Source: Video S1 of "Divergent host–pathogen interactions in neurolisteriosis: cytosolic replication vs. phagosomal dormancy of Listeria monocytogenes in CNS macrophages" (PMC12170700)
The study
The authors compare how two kinds of bovine macrophage, microglia (resident in the brain) and monocyte-derived macrophages (MDM, grown from blood monocytes), interact with the bacterium Listeria monocytogenes, a cause of brain infection in cattle and humans. They use brain tissue from natural cases and primary cells infected in culture.

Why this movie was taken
It is live imaging of cultured cells after exposure to GFP-expressing wild-type Listeria (strain JF5203). The two cell types are shown one after the other, not side by side: microglia in the first half (playback 0-15 s), MDM in the second (15-30 s). Each covers about 35 min, so the faint clock at top left should restart at the switch. Green: bacteria. Cells carry Actin Tracker and nuclei Hoechst 33342; the colours are not stated, but cell bodies appear blue and nuclei cyan. Many frames are repeats. Scale bar 20 µm.

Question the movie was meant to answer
How does each cell type behave in the presence of the bacteria, and what happens between cells and bacteria over this period?

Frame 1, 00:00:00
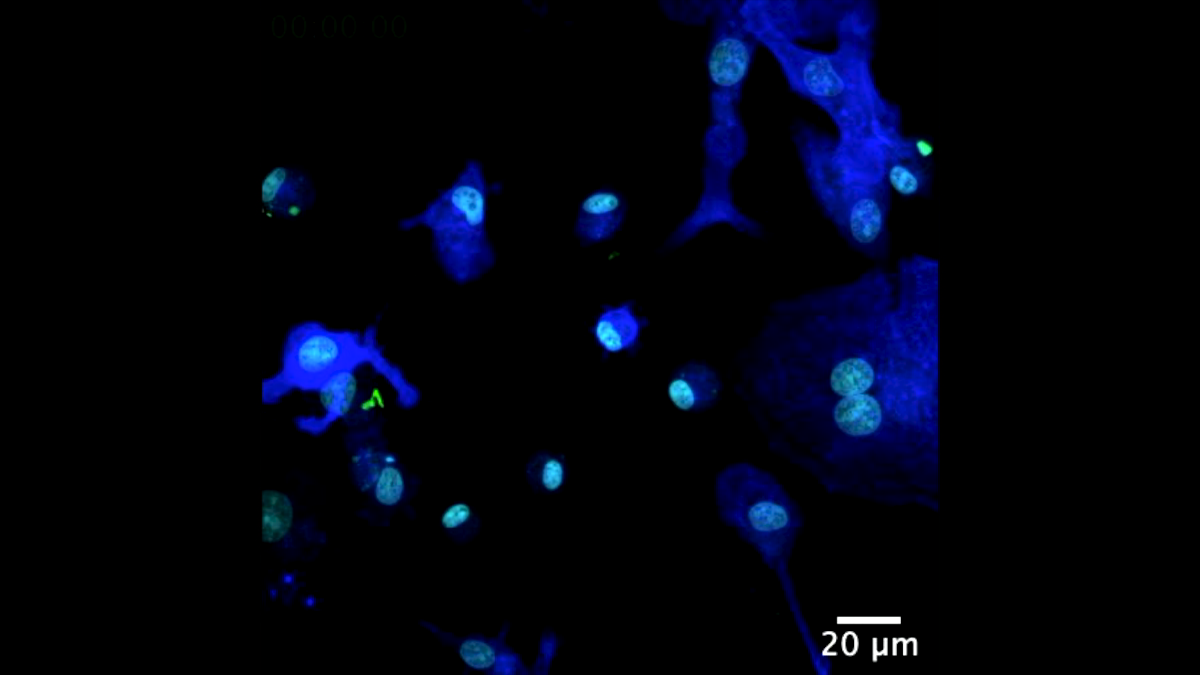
Primary bovine microglia, the brain's resident macrophages, are sharing a culture with GFP-expressing *Listeria monocytogenes*. Macrophages use actin to probe their surroundings, crawl, and wrap bacteria into phagosomes that normally mature into killing compartments. *Listeria* is known to counter this by breaking the phagosome with listeriolysin O, multiplying in the cytosol, and using ActA to polymerise host actin and push into neighbouring cells. The movie tests which side prevails over about 35 minutes: whether microglia find, engulf and contain bacteria, or let them persist and spread.

At the start, contact is sparse and uneven. The cells range from small and rounded, with the nucleus pushed to one side, to branched or elongated cells with strong Actin Tracker signal; one very large, thinly spread cell has two nuclei, and may be a fused or undivided microglial cell or a contaminating glial cell. Most cells carry no obvious bacteria. A chain-like bacterial group lies beneath an arm of a branched cell, a compact GFP mass sits against a small cell beside the large cell cluster, and a few GFP spots overlap a rounded cell at the field's edge. A faint bacterial group lies free between cells. One image cannot separate engulfed from surface-attached bacteria, and no actin tails are resolved.

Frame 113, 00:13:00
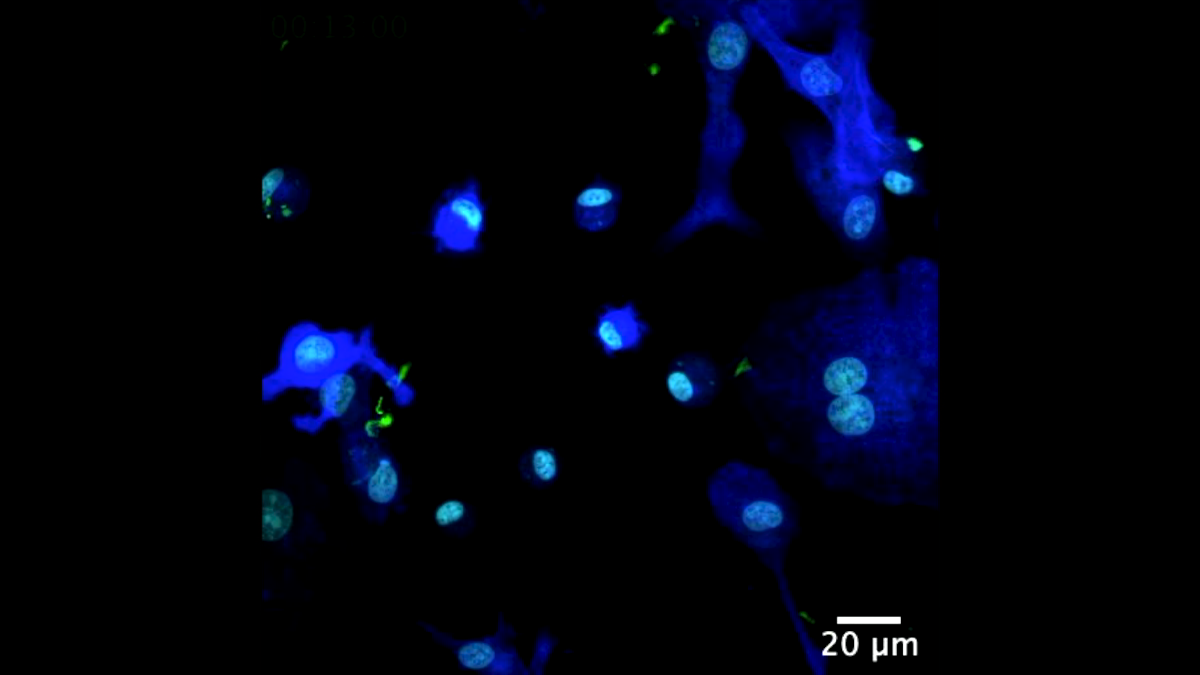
The microglia are now meeting more bacteria, but contact so far comes mostly from bacteria reaching the cells rather than cells pursuing them. Faint GFP groups appear at new places between cells and vanish within minutes, so they are probably suspended and drifting through the focal plane. Their number rises from three to about eight; *Listeria* inside host cells has been timed at about 80 minutes per doubling (PMC11838505), so the extra groups are mainly arrivals, not growth.

The branched microglial cell barely moves, yet bacteria collect beside it. The chain under its arm bends and becomes a larger tangle, while another group reaches the arm near its tip and partly overlaps it. This could be capture or early uptake, but overlap alone cannot show that the bacteria are inside.

Its large, broad neighbour steadily withdraws its processes and contracts into a compact cell with short spikes, its footprint falling from about 600 to 360 µm², mostly within ten minutes. Mean Actin Tracker signal rises by about a third while the total does not rise, so the same dye is being packed into a thicker body rather than much new actin being labelled. Bacteria only briefly passed its edge, so activation, secreted toxin or imaging stress are all possible causes.

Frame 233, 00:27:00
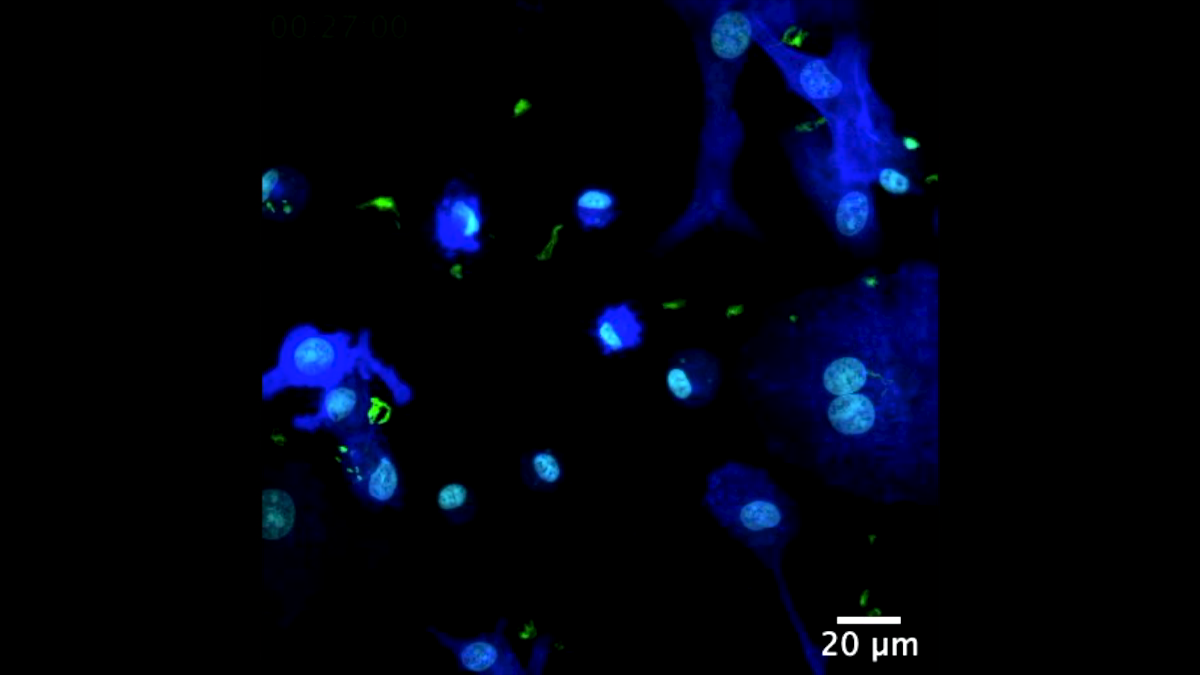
Retention now separates lasting contacts from passing ones: a few microglia hold bacteria, while most of the thicker bacterial traffic slips by. The tangle beneath the branched cell's arm nearly doubles in GFP area between about 14 and 16 minutes, just as the group at the arm's tip disappears, so that group probably joined it. It then folds into a ring about 9 µm across by roughly 20 minutes and stays put. Chains confined in a vacuole could coil this way, but so could a clump tethered to the surface. The dim cell under the arm may be its real host, and from about 20 minutes that cell's nucleus begins to shrink and brighten, an early sign of chromatin condensation.

The next elongated cell receives a small fragment at about 14 minutes. Within two minutes it lies as separate rods, and a pair of rods then stays near the nucleus, the best candidate here for new uptake, though growth or killing cannot be judged. A longer chain that lands across the same cell is gone from it within about ten minutes.

Bacteria over the oval, tailed cell also disappear within minutes. The contracted neighbour of the branched cell extends no process toward groups passing its edge, so its contraction has not become pursuit. No actin tails or cell-to-cell spread are evident.

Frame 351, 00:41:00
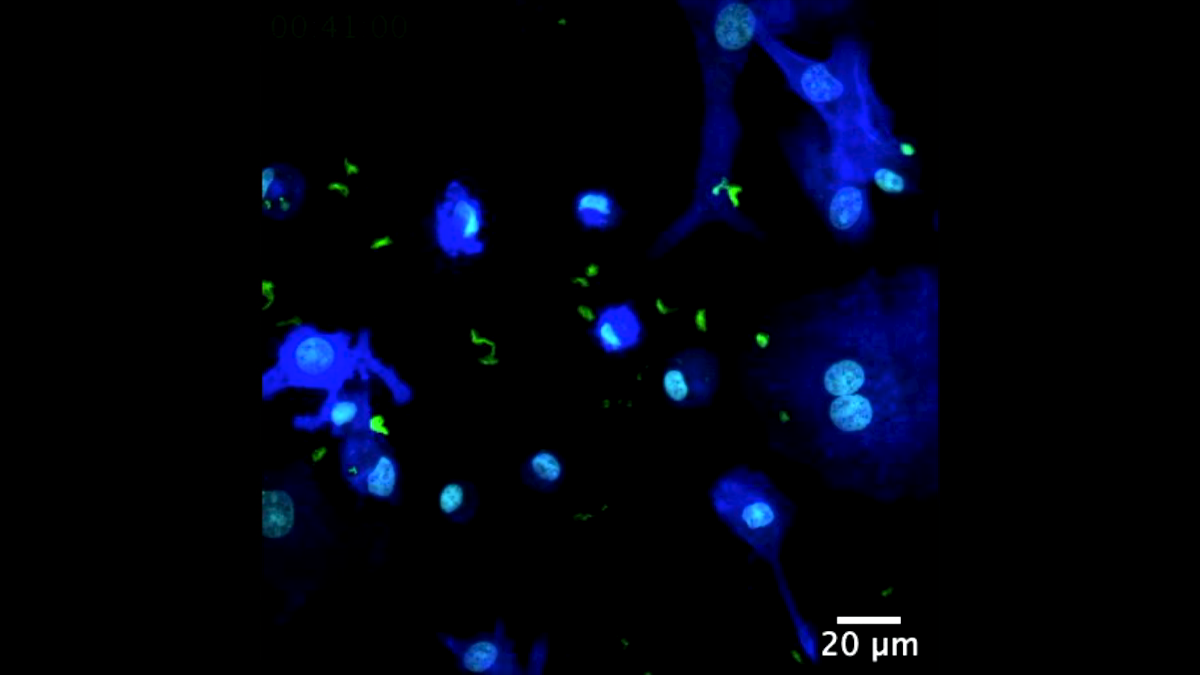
The microglia still act as selective holders rather than hunters, and the held bacteria are being packed more tightly. The ring beneath the branched cell's arm opens, then folds into a solid clump within about 14 minutes. The dim cell beside it changes too: its body stains more strongly, its edge now seems to meet the clump, and its nucleus has shrunk to little more than half its starting area. Its total Hoechst signal barely changes, so the same DNA is being condensed, which suggests a stressed or dying cell. That weakens the reading of healthy engulfment, since contraction around a surface-bound clump would look similar.

The elongated cell below rounds up. Bacteria at its margin leave, while the deeper rods near the nucleus stay as one compact GFP spot, which fits uptake of one or a few bacteria. The rounded cell at the field's edge and the small cell beside the large cluster keep their bacteria, which suggests firm attachment or internalisation.

Free chains tumble past at about 3-6 µm per minute, mostly in one shared direction, so fluid probably carries them. The small central spiky cell smooths its outline without capturing those at its edge. The oval, tailed cell's nucleus also shrinks from about 32 minutes, some ten minutes after bacteria crossed that cell, so lasting contact is not needed for this change.

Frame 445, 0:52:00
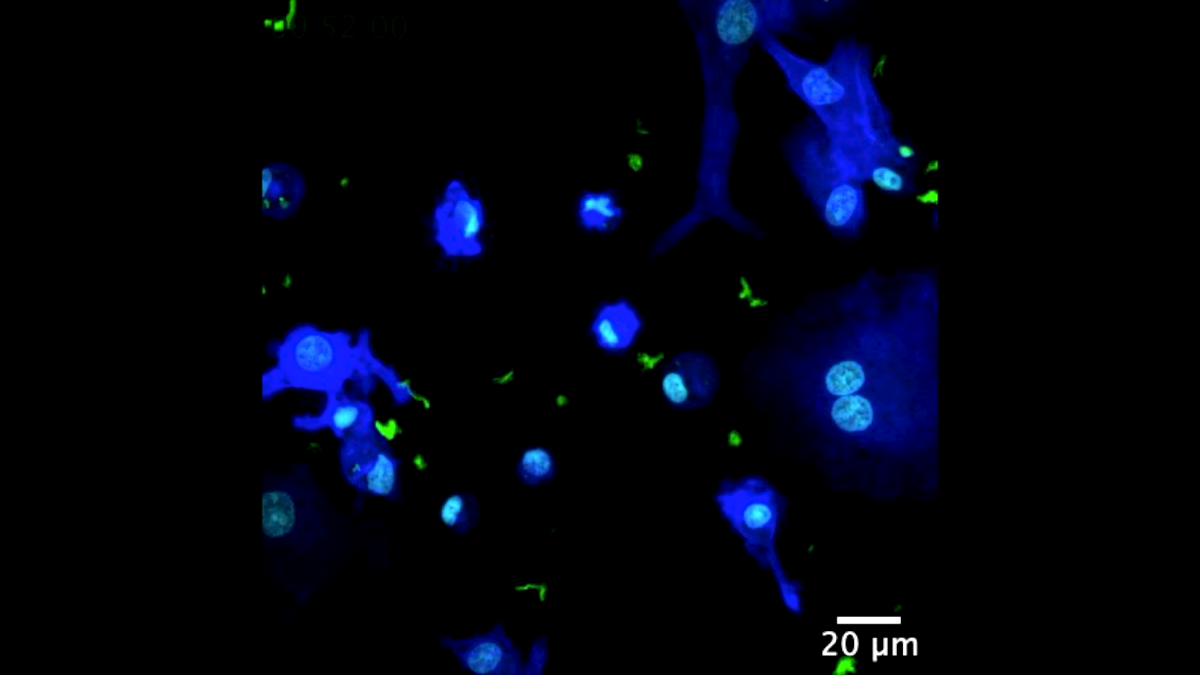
The microglia continue to lose more contacts than they keep, and several change shape without any lasting contact. The tailed cell pulls its tail in by roughly 15 µm while its body compacts and stains more strongly with Actin Tracker, and its nucleus is now about two-thirds of its original area. Bacteria brush its tail tip and later its flank, but none stays. The small rounded cell nearest the forked one turns lumpy and its nucleus becomes lobed, which could be blebbing before death or strong cortical contraction. With the dim cell's condensed nucleus, this makes stress on the whole culture a plausible cause, from soluble toxin or from imaging.

The packed clump by the branched cell shifts about 3 µm outward and now lies clear of the dim cell's edge, so surface tethering looks likelier than engulfment. Bacteria over the forked cell drift off at about 3 µm per minute. Two chains merge beside the small central spiky cell and linger there, perhaps snagged, while another newly overlaps the branched cell's arm tip. Only the small, established GFP spots persist in their cells.

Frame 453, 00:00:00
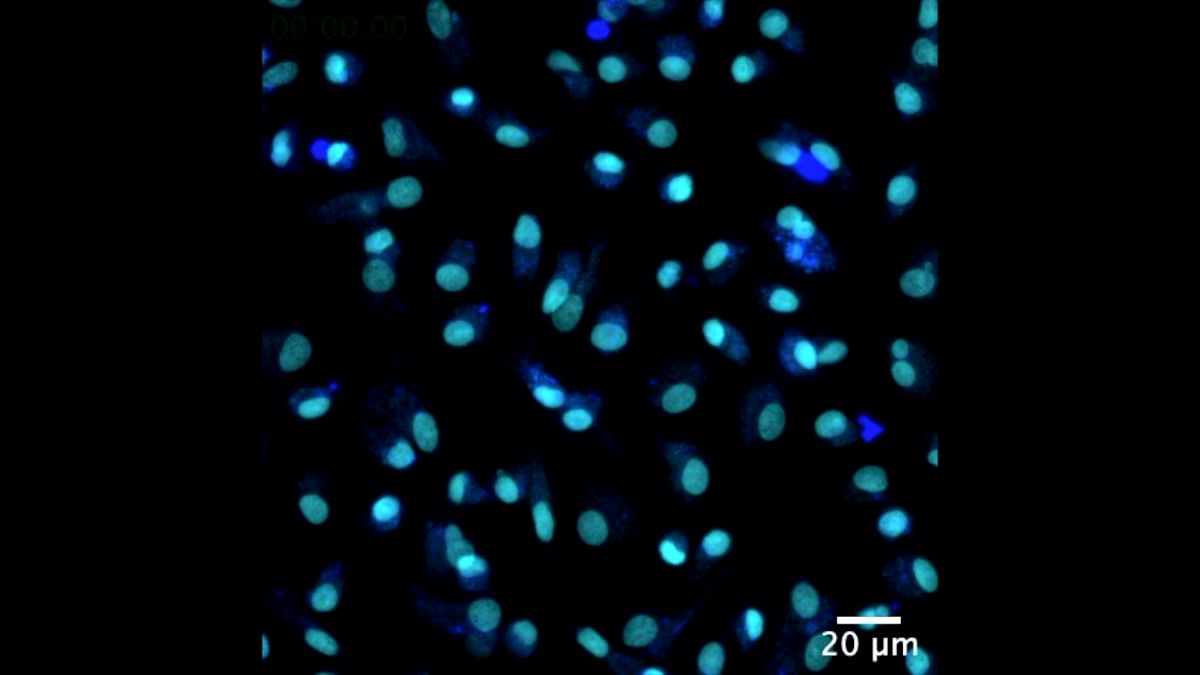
The movie has switched to monocyte-derived macrophages, so this is a new culture and a new time zero rather than a change in the microglia. These MDM form a much denser population, about 70 mostly small, oval or short-tailed cells, with nuclei about 10 µm long often sitting at one end. That polarity fits macrophages able to crawl, though one image cannot show movement. Actin Tracker is faint and speckled in most cells, perhaps in small adhesions or podosomes, which are common in cultured macrophages, but staining or display settings may differ between cultures. A few intense, anucleate bodies beside cells could be dead-cell remnants or dye aggregates, and one granular cell with clustered nuclei may be fused, dividing or dying.

No GFP bacteria are evident on, in or between the MDM. They may not yet have reached the focal plane, or may be too dim or few to see; clearance cannot be inferred from a starting image. With many more macrophages per field, later differences in contact must be judged per cell.

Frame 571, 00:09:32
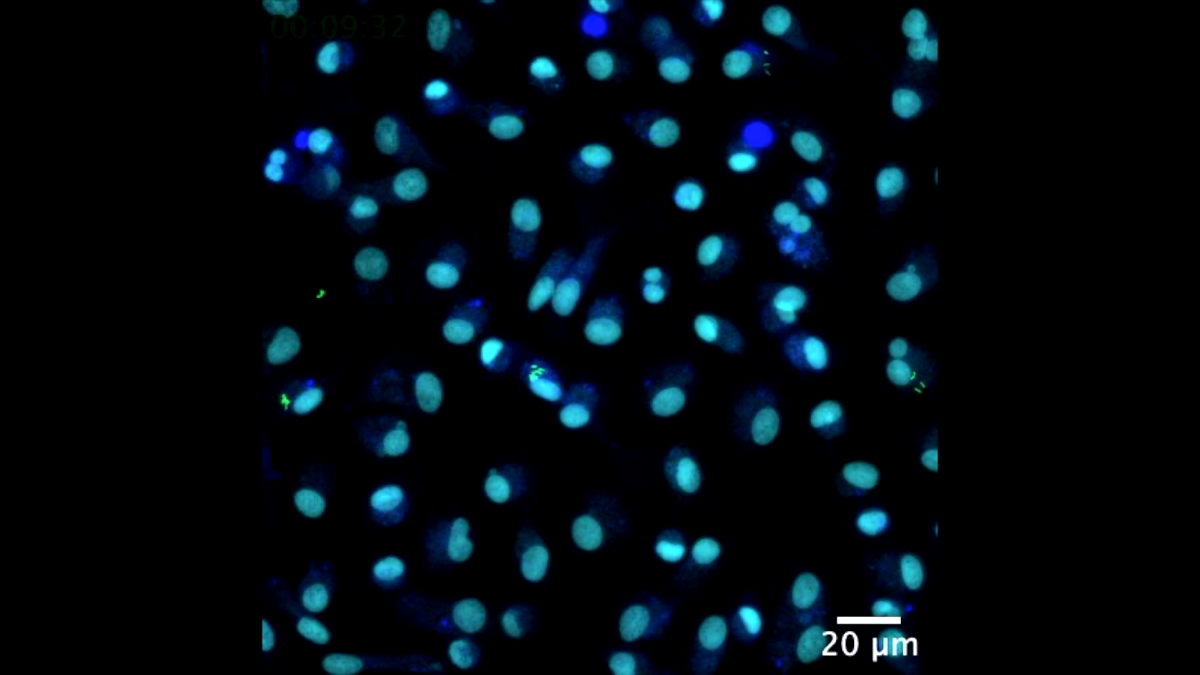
The MDM are crawling and beginning to capture bacteria, but only about four of roughly 70 cells have contact so far. In the clearest case, a GFP group appears at the tip of an elongated central cell by 00:52, then shifts about 7 µm toward its nucleus by 04:20 and stays there. Since the nucleus hardly moves, this fits capture and actin-driven inward transport, probably with phagocytosis, although bacteria riding on the upper surface would look similar. A second MDM meets this site and leaves with no visible bacteria.

Another small MDM meets a short chain by 05:12, at first with one end trailing outside the cell. By 08:40 it lies as about three separate rods over the cytoplasm opposite the nucleus, while a chain between cells stays whole, so capture and dispersal are likely here too. A further MDM gathers a chain into a clump at its edge, and a binucleate cell carries rods mostly at its margin; attachment is as likely as uptake in both.

About 13 of 68 tracked nuclei travel more than 5 µm and six more than 10 µm, including cells without bacteria, so much of this motility looks like undirected patrolling. It is already slowing: the median speed falls from about 0.7 to 0.3 µm per minute. Some intense anucleate bodies drift in and out, supporting loose debris; one stays with a moving cell. GFP in the central cell is not lost, so killing cannot be judged.

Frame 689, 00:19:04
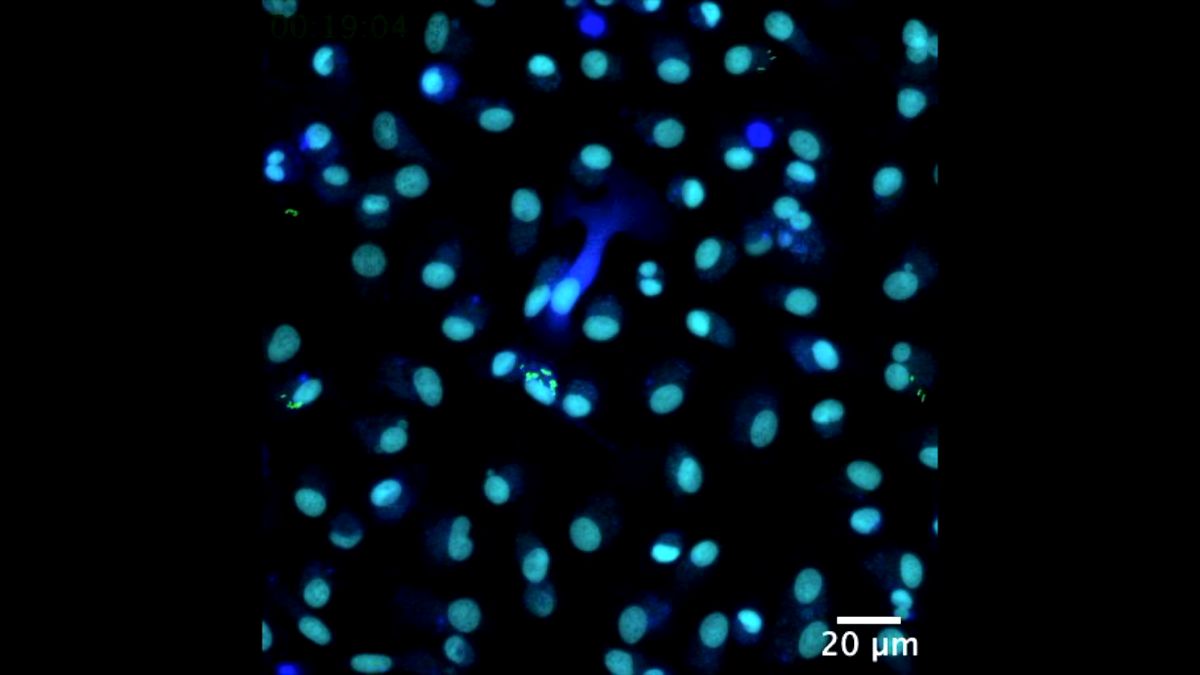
The MDM keep a tight hold on captured bacteria, and the central host now carries about twice as many. Its GFP area doubles within one 52-second interval, between 12:08 and 13:00, with a rod projecting from the far side of the nucleus; that is far too fast for *Listeria* to divide, so a second group has probably arrived. By about 15:00 the bacteria form an arc along the nucleus and stay with the cell, which supports uptake. The MDM that gathered a clump draws it about 2 µm nearer, until it lies close to the nucleus, so uptake is likelier there too. The separate rods in the small third host also remain, whereas those at the binucleate cell stay mostly peripheral. A free chain visible from 12:08 lies between cells without being captured, so persistence alone does not prove uptake.

A nearby elongated MDM without visible bacteria steadily gains diffuse Actin Tracker signal, revealing a broad, fan-shaped lamella. Because the body brightens too, dye entry through a leaky membrane, perhaps from listeriolysin O or light damage, is as plausible as actin assembly. A distant rounded MDM also brightens around its nucleus. Crawling has slowed further: the median is about 0.2 µm per minute and only about three of 76 nuclei move more than 5 µm. GFP shows no clear loss.

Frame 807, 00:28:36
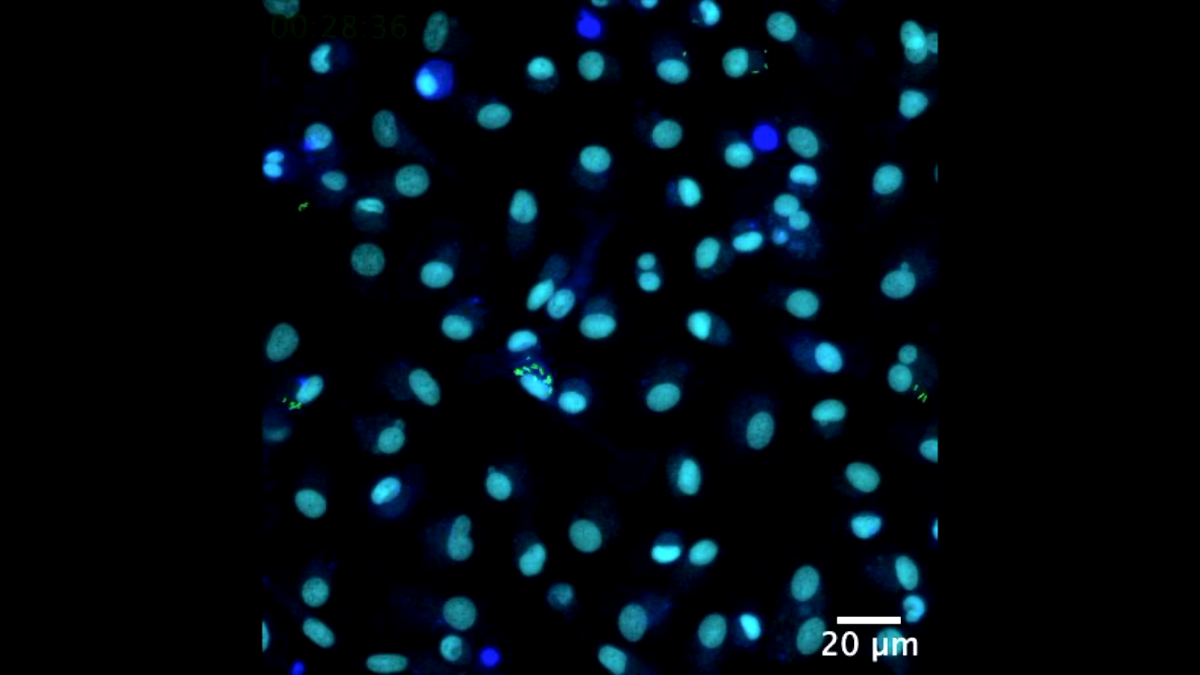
One MDM now appears to lose membrane integrity. The elongated cell with no visible bacteria keeps a bright body and lamella through 22:32, although the fan narrows after 21:40; by the next image, 23:24, about three-quarters of the fan's Actin Tracker signal is gone, and by 24:16 almost all of it. A faint stalk is left, and the nucleus shrinks by about a quarter, dims and becomes mottled. Loss within about a minute fits leakage of cell contents during lytic death, and makes the actin assembly suggested earlier less likely. Inflammasome-driven pyroptosis, listeriolysin O damage or light injury could all be responsible; without a membrane-integrity dye, death is not proven.

The central host retains its bacteria as separate rods in an arc beside the nucleus, neither packed together nor clearly fewer. Its neighbour's nucleus swings about 10 µm to the other side of the arc, so either cell may now be touching the bacteria. The second host's group loosens slightly, while a bacteria-free MDM crawls roughly 35 µm to stop near it, without visible capture. That cell is now an exception, since most MDM move no more than about 1 µm over this whole interval. No actin tails or spread are evident.

